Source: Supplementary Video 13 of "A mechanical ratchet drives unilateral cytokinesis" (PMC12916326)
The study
The first zebrafish cells are very large, sit on yolk and divide with an actin band that has loose ends instead of a closed ring. The authors image living embryos, cut the band with a laser, measure the mechanics of the cytoplasm and perturb microtubules with drugs.

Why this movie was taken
It belongs to experiments with SbTubA4P, a microtubule inhibitor switched on by 405 nm light. In these experiments it is activated during interphase of the first division, after the contractile band has started to grow. The frame label gives 30 µM SbTubA4P. Actin is orange and microtubules are grey; elsewhere the paper uses utrophin–mCherry and DCX–GFP, but the reporters are not stated for this movie. The file opens with a title card; the last frame shows a single panel. A clock in minutes is printed (27.0 min in the last frame); frame interval, clock zero and activation time are not known here. Scale bar 100 µm.

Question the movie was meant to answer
What happens to the contractile band and the cell surface when the inhibitor is activated in interphase?

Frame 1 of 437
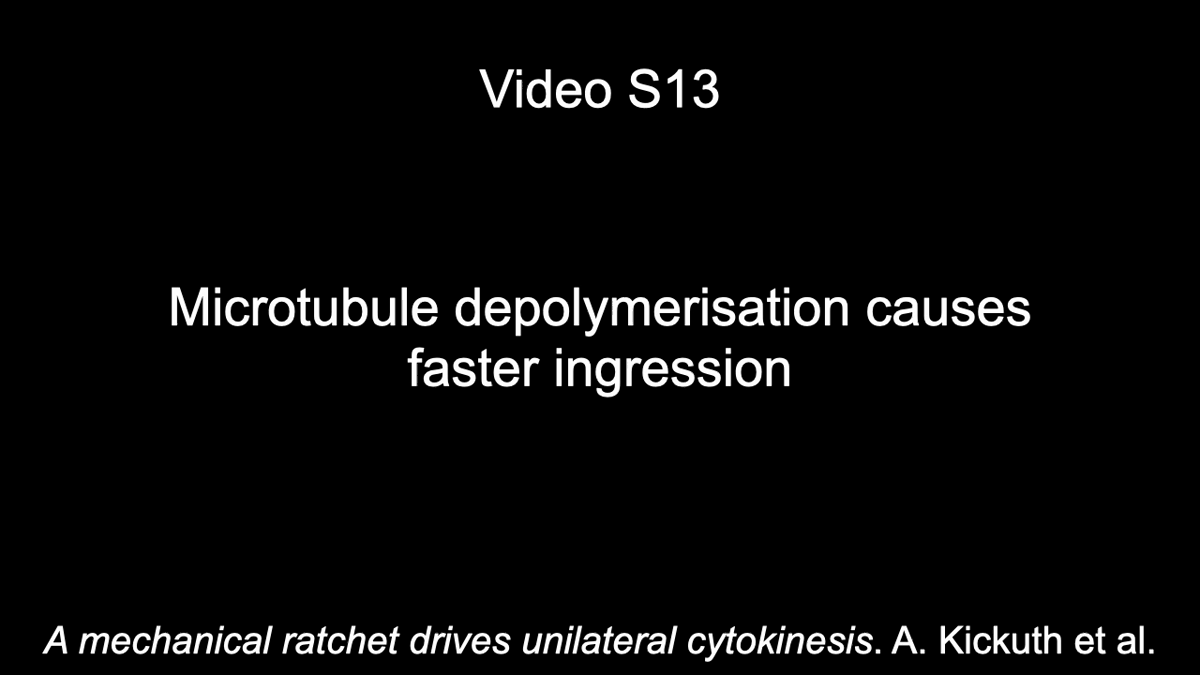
The one-cell zebrafish embryo is a dome of cytoplasm (the blastodisc) sitting on a yolk too large to cut through, so its first division cannot close a ring. Instead an actomyosin band assembles at the cortex between the two spindle poles, lengthens toward the margins with its ends free, and draws the surface down as a furrow. A contracting band with loose ends should simply shorten unless something holds it along its length. Microtubules are candidates for that support: after mitosis, large asters grow from the poles, position the furrow in many embryos, and fill and probably stiffen the cytoplasm. That stiffness could anchor the band, yet also resist its inward movement.

Light-activated SbTubA4P separates these roles, because microtubules are removed only after the band has begun to form, sparing its initial positioning. If asters mainly resist, the band should sink faster; if they mainly anchor, it should slip, recoil or lose its furrow. Both could happen in turn.

No embryo is visible yet, so the state of the band and asters is unknown. The title card states the authors' conclusion, that depolymerisation speeds ingression; the coming frames must show whether microtubule signal falls and whether the furrow deepens or merely collapses.

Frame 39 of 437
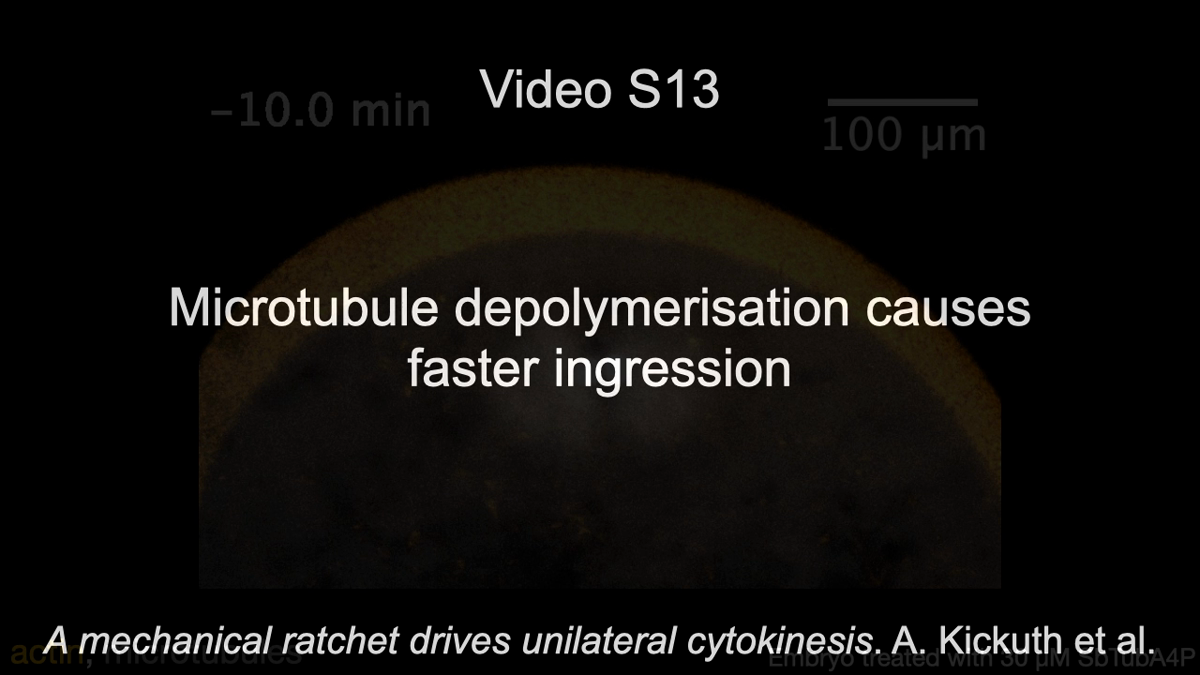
The embryo now appears before its first furrow: at a clock reading of −10.0 min the cell has a smooth, unindented outline, and no actin band can be made out across it. Microtubule signal is concentrated as a diffuse haze near the cell centre, perhaps in two faint lobes, and fades outward. That would fit a spindle or young asters whose microtubules have not yet filled this very large cell, though the picture is still fading in, so neither the stage nor a weak band can be judged.

The broad rim outside the darker cytoplasm carries signal that looks mixed rather than purely actin, so it may be yolk or curved cell margin and should not be read as the contractile band.

The negative clock means zero marks a later event, possibly band onset or photoactivation. Since the inhibitor is meant to be activated only after the band starts growing, this is probably the untreated baseline, with microtubules intact. No change over time can be read yet.

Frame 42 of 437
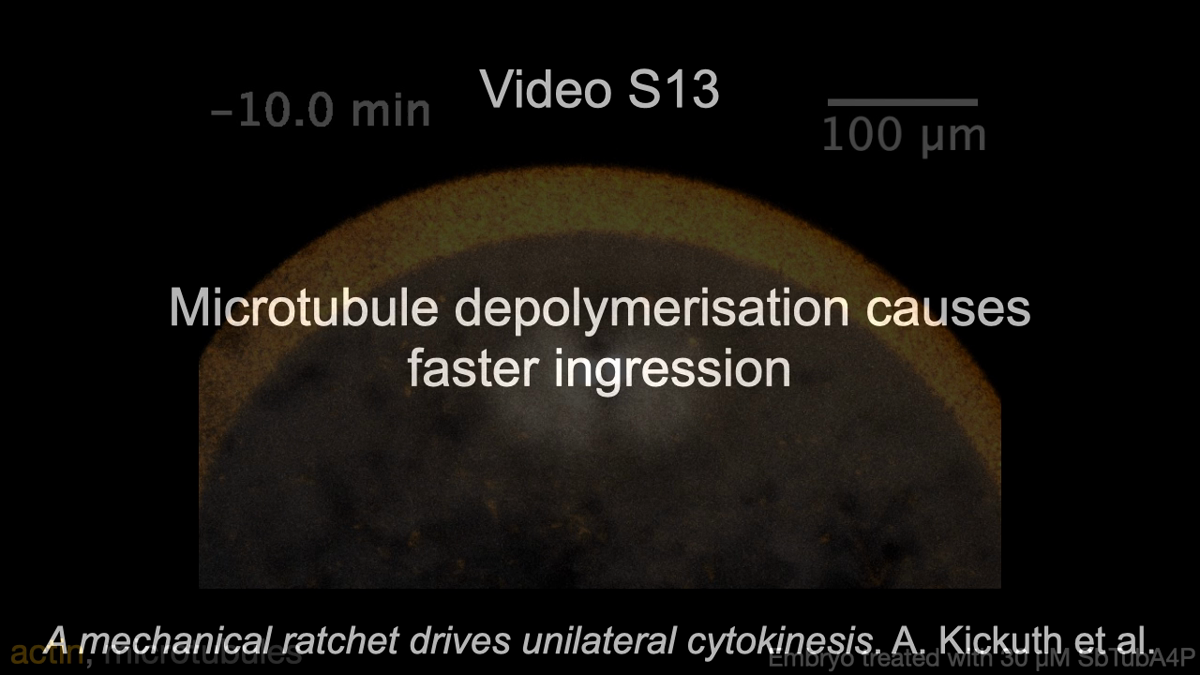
The embryo is still at −10.0 min, so no biological time has passed. The picture is only fading in, and its rising brightness does not mean that microtubules are polymerising.

The clearer view does strengthen the reading of two lobes: microtubule signal now separates into two hazy patches on either side of a darker gap near the cell centre, a few tens of micrometres apart. That suggests a pair of young asters around separated spindle poles, probably late in mitosis or just after it, although single microtubules cannot be resolved and a spindle is not ruled out. Most of the cytoplasm beyond them carries much weaker signal, as expected if the asters have yet to grow out toward the cortex.

No actin band is distinguishable in the gap between the lobes, where one would be expected to form. The smooth cell edge and intact central microtubule signal still fit a baseline before photoactivation.

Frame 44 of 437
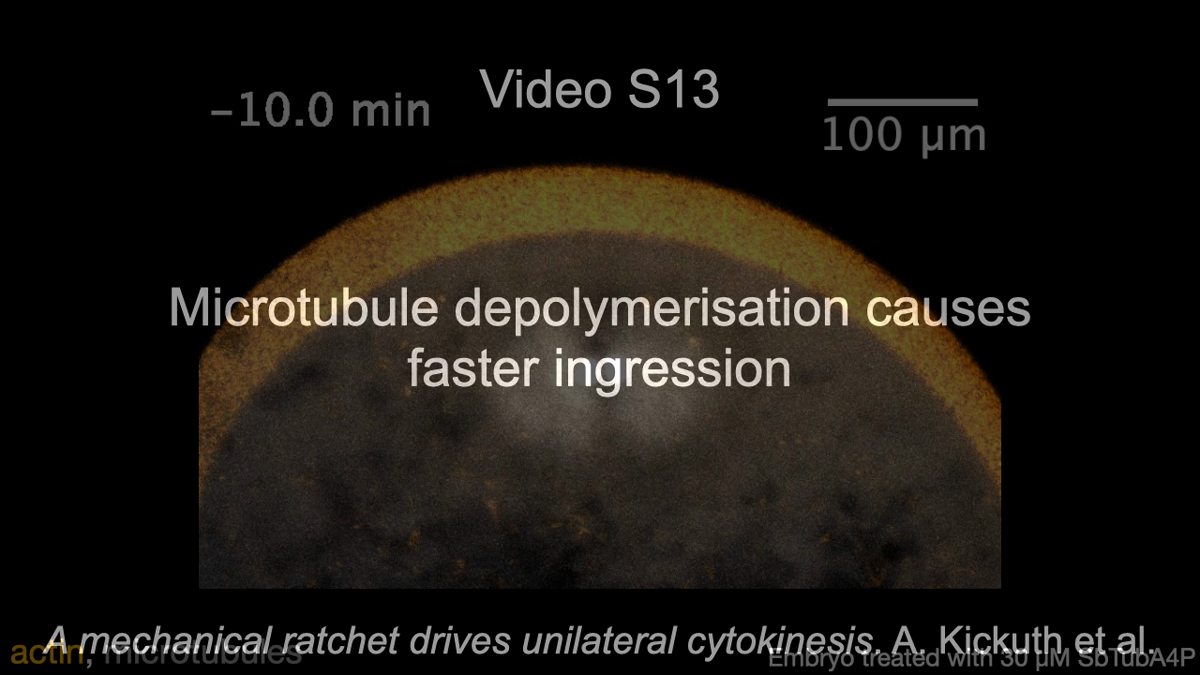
The embryo is still at −10.0 min, so neither the asters nor the cortex have changed. The stronger signal comes only from the movie fading in and says nothing about microtubule growth.

The clearer view supports two separate microtubule masses, with centres very roughly 60 µm apart and a darker strip between them. This fits paired asters on either side of the future division plane better than one continuous spindle, whose midzone would normally carry microtubules, although the title still covers part of the gap. Their haze fades well short of the cell margin, so much of the cytoplasm probably still lacks a dense aster network.

Small actin-positive specks are scattered deeper in the cytoplasm, among dark inclusions that may be yolk granules, but they do not line up into a band. With the outline still smooth, furrowing has not visibly begun, and nothing yet shows a response to the inhibitor.

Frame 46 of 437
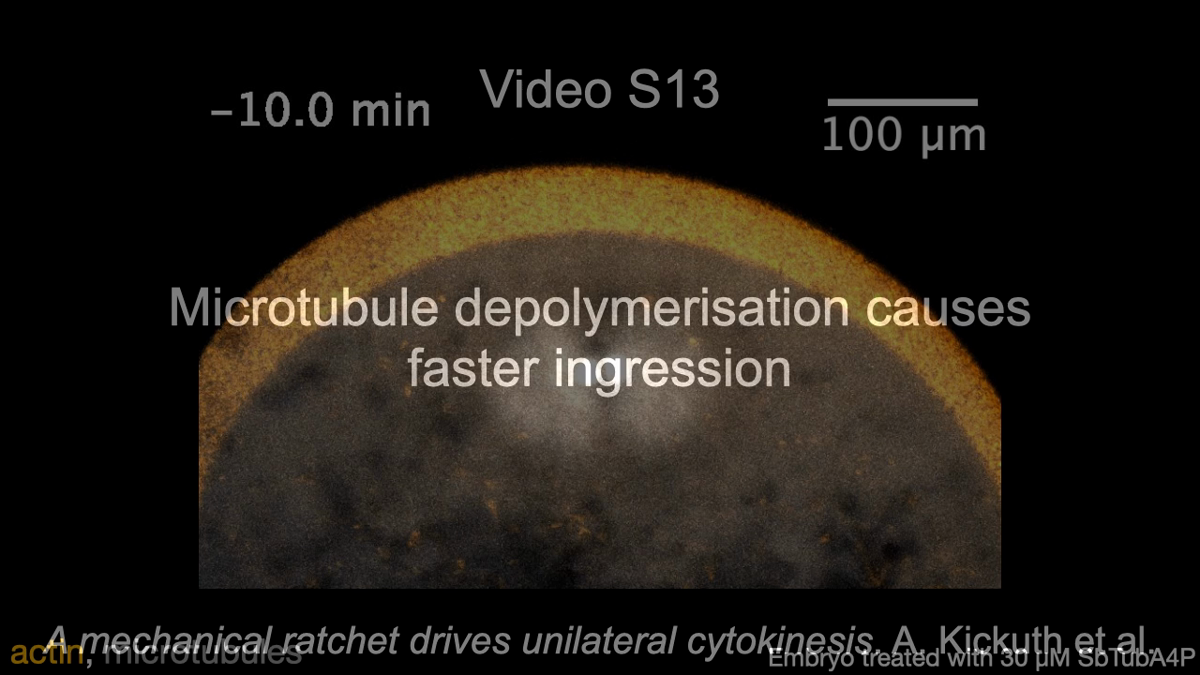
The embryo is still at −10.0 min, so the cell has not moved on in its cycle, and the brighter signal is again only the fade-in.

The clearer view does change one reading. A small, compact bright patch lies between the two microtubule lobes, partly behind the title, with the dark gap running below it. My earlier argument that an empty midzone favours separate asters over a spindle is therefore weaker. The patch could be midzone microtubules left from anaphase, bundled between the separating chromosome sets, with the lobes as asters growing from the poles. It could also be the dense part of a spindle seen obliquely, and the lettering hides too much to choose.

Either way, the microtubules are still concentrated near the cell centre. The outline shows no indentation and no actin band is distinguishable, so there is still no sign of furrowing or of a response to the inhibitor.

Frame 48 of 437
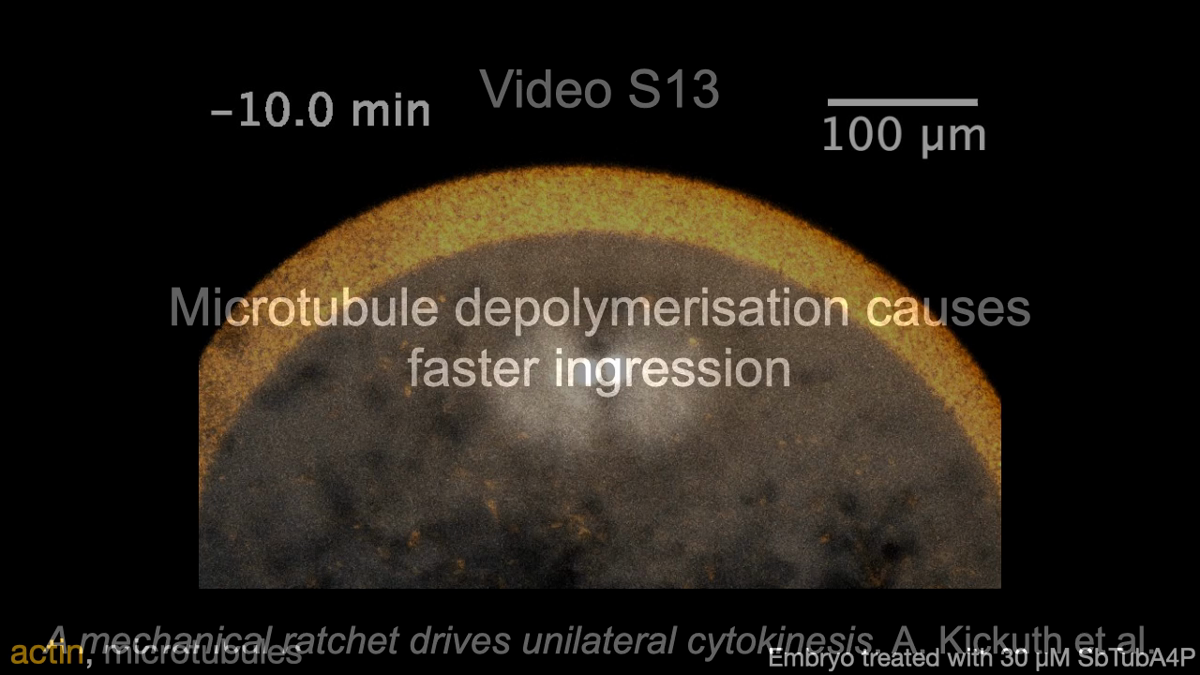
The embryo is still at −10.0 min, so the same instant of the first division is on screen and nothing biological has happened. The slightly stronger signal is still the fade-in.

As the title lettering weakens, the compact patch between the two microtubule lobes stays bright, so it is probably real signal and not a product of the overlaid text. The dark strip now appears both above and below it, as if the patch, roughly 35 µm across, bridges an otherwise microtubule-poor plane. This modestly favours a leftover anaphase midzone between two young asters, with the strip as the boundary where they meet, though a spindle seen obliquely remains possible.

If that is right, the strip marks the future division plane. No actin band or indentation can be made out along it, so this is still a baseline, with no visible response to the inhibitor.

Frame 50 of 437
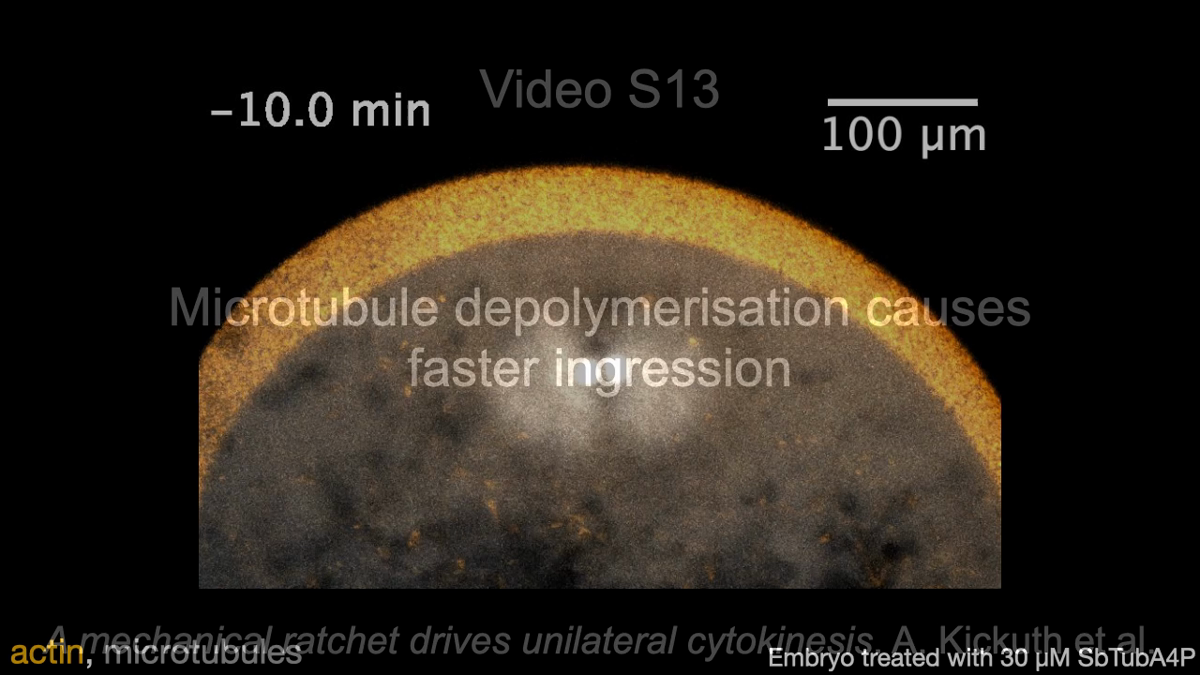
The first division is still held at −10.0 min, so the microtubules and cortex have not changed; the rising contrast is only the fade-in.

The compact patch between the two microtubule lobes still stands out as the lettering dims. This supports a real, dense microtubule structure there, but does not settle whether it is a leftover anaphase midzone or part of a spindle seen obliquely.

The dark inclusions, possibly yolk granules, lie mostly well outside the lobes, in cytoplasm with weaker microtubule signal. The asters may be excluding them, though the granules could simply lie nearer the yolk at this focal depth. If the cytoplasm is later seen to rearrange as microtubule signal falls, that would help show whether the asters hold its contents in place.

The outline remains smooth and no actin band is distinguishable between the lobes, so there is still no evidence of ingression or of an inhibitor response.

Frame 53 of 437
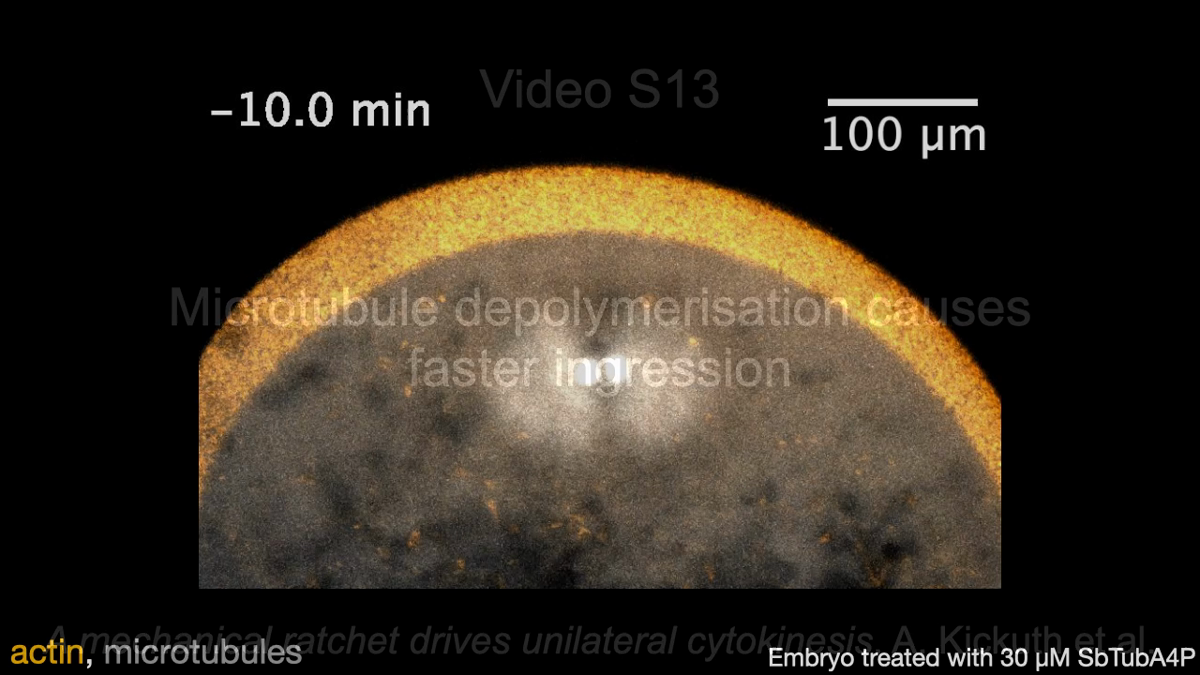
The embryo is still held at −10.0 min, so neither microtubules nor cortex have changed, and the brighter signal is only the fade-in.

With the lettering weaker, the compact patch between the asters, roughly 30–35 µm across, looks less like one block than two bright parts flanking a slightly dimmer middle, in line with the dark strip above and below. If that split is real, my preference for a leftover anaphase midzone weakens, because bundled midzone microtubules should be densest at the division plane. Two half-spindles facing each other across the chromosomes would fit better, with the hazy lobes as asters around the poles. That would place the cell in mitosis, before the interphase asters expand. The remaining letters cross exactly this spot, though, so the split may be partly theirs.

No actin band or indentation is distinguishable at the smooth cell edge, which still fits a baseline before activation.

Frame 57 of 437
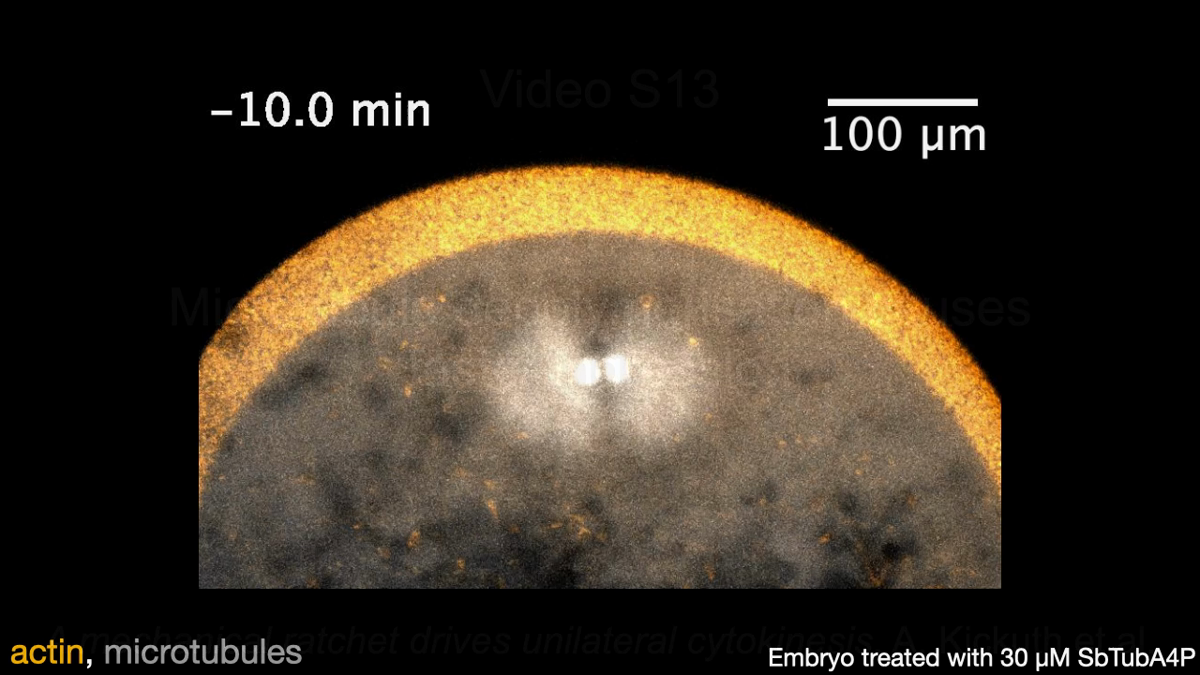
The embryo is still at −10.0 min, so neither microtubules nor cortex have changed. With the lettering nearly gone, the split in the central patch proves real: two compact, rounded microtubule-bright bodies, each roughly 18 µm across and about 18 µm apart centre to centre, flank a dimmer middle, each nested in the inner side of a hazy aster.

This shape fits two readings. The bodies could be half-spindles facing each other across chromosomes that exclude the reporter. They could equally be the two halves of an anaphase midzone whose central overlap carries little of this reporter, so the split alone does not rule out a leftover midzone. Paired asters already lie outside the bodies, which leans toward anaphase. With no DNA marker, a pair of nuclei that accumulate the reporter is not excluded.

The scattered actin specks in the cytoplasm probably belong to this mitotic state too, because in an embryo filmed without the drug in the same study such specks are plentiful only in mitosis. The smooth outline, with no distinguishable band, suggests activation has yet to come.

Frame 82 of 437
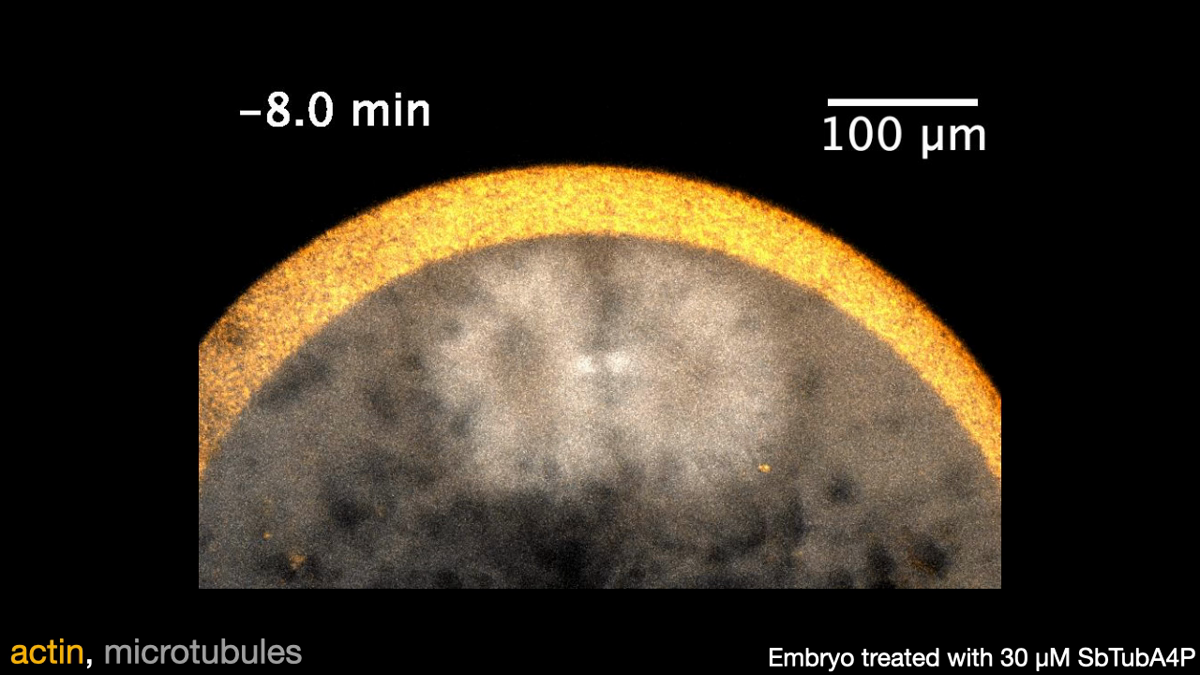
The two asters are growing rapidly outward, carrying the cell out of mitosis toward interphase. Between −10.0 and −8.0 min their combined width rises from about 135 to 230 µm, so each outer front advances roughly 24 µm/min, and their upper edges now approach the inner border of the actin-positive rim. Each aster also thins toward its middle, most clearly on one side, as if microtubules are lost near the pole while growth continues at the periphery. The darker strip between them persists, so the fronts probably meet there without fully mixing.

The two compact bodies part only from about 18 to 23 µm and begin to dim by −8.0 min. With the asters expanding, late anaphase or telophase now fits best, with the bodies as dissolving central-spindle halves. The cytoplasmic actin specks vanish over the same two minutes, from roughly 25 to 3. In an embryo filmed without the drug in the same study such specks mark mitosis, so their loss supports mitotic exit.

Dark inclusions are sparse within the asters and denser just below, consistent with granules being displaced. With microtubules expanding and no distinguishable band or indentation, inhibition is not apparent.

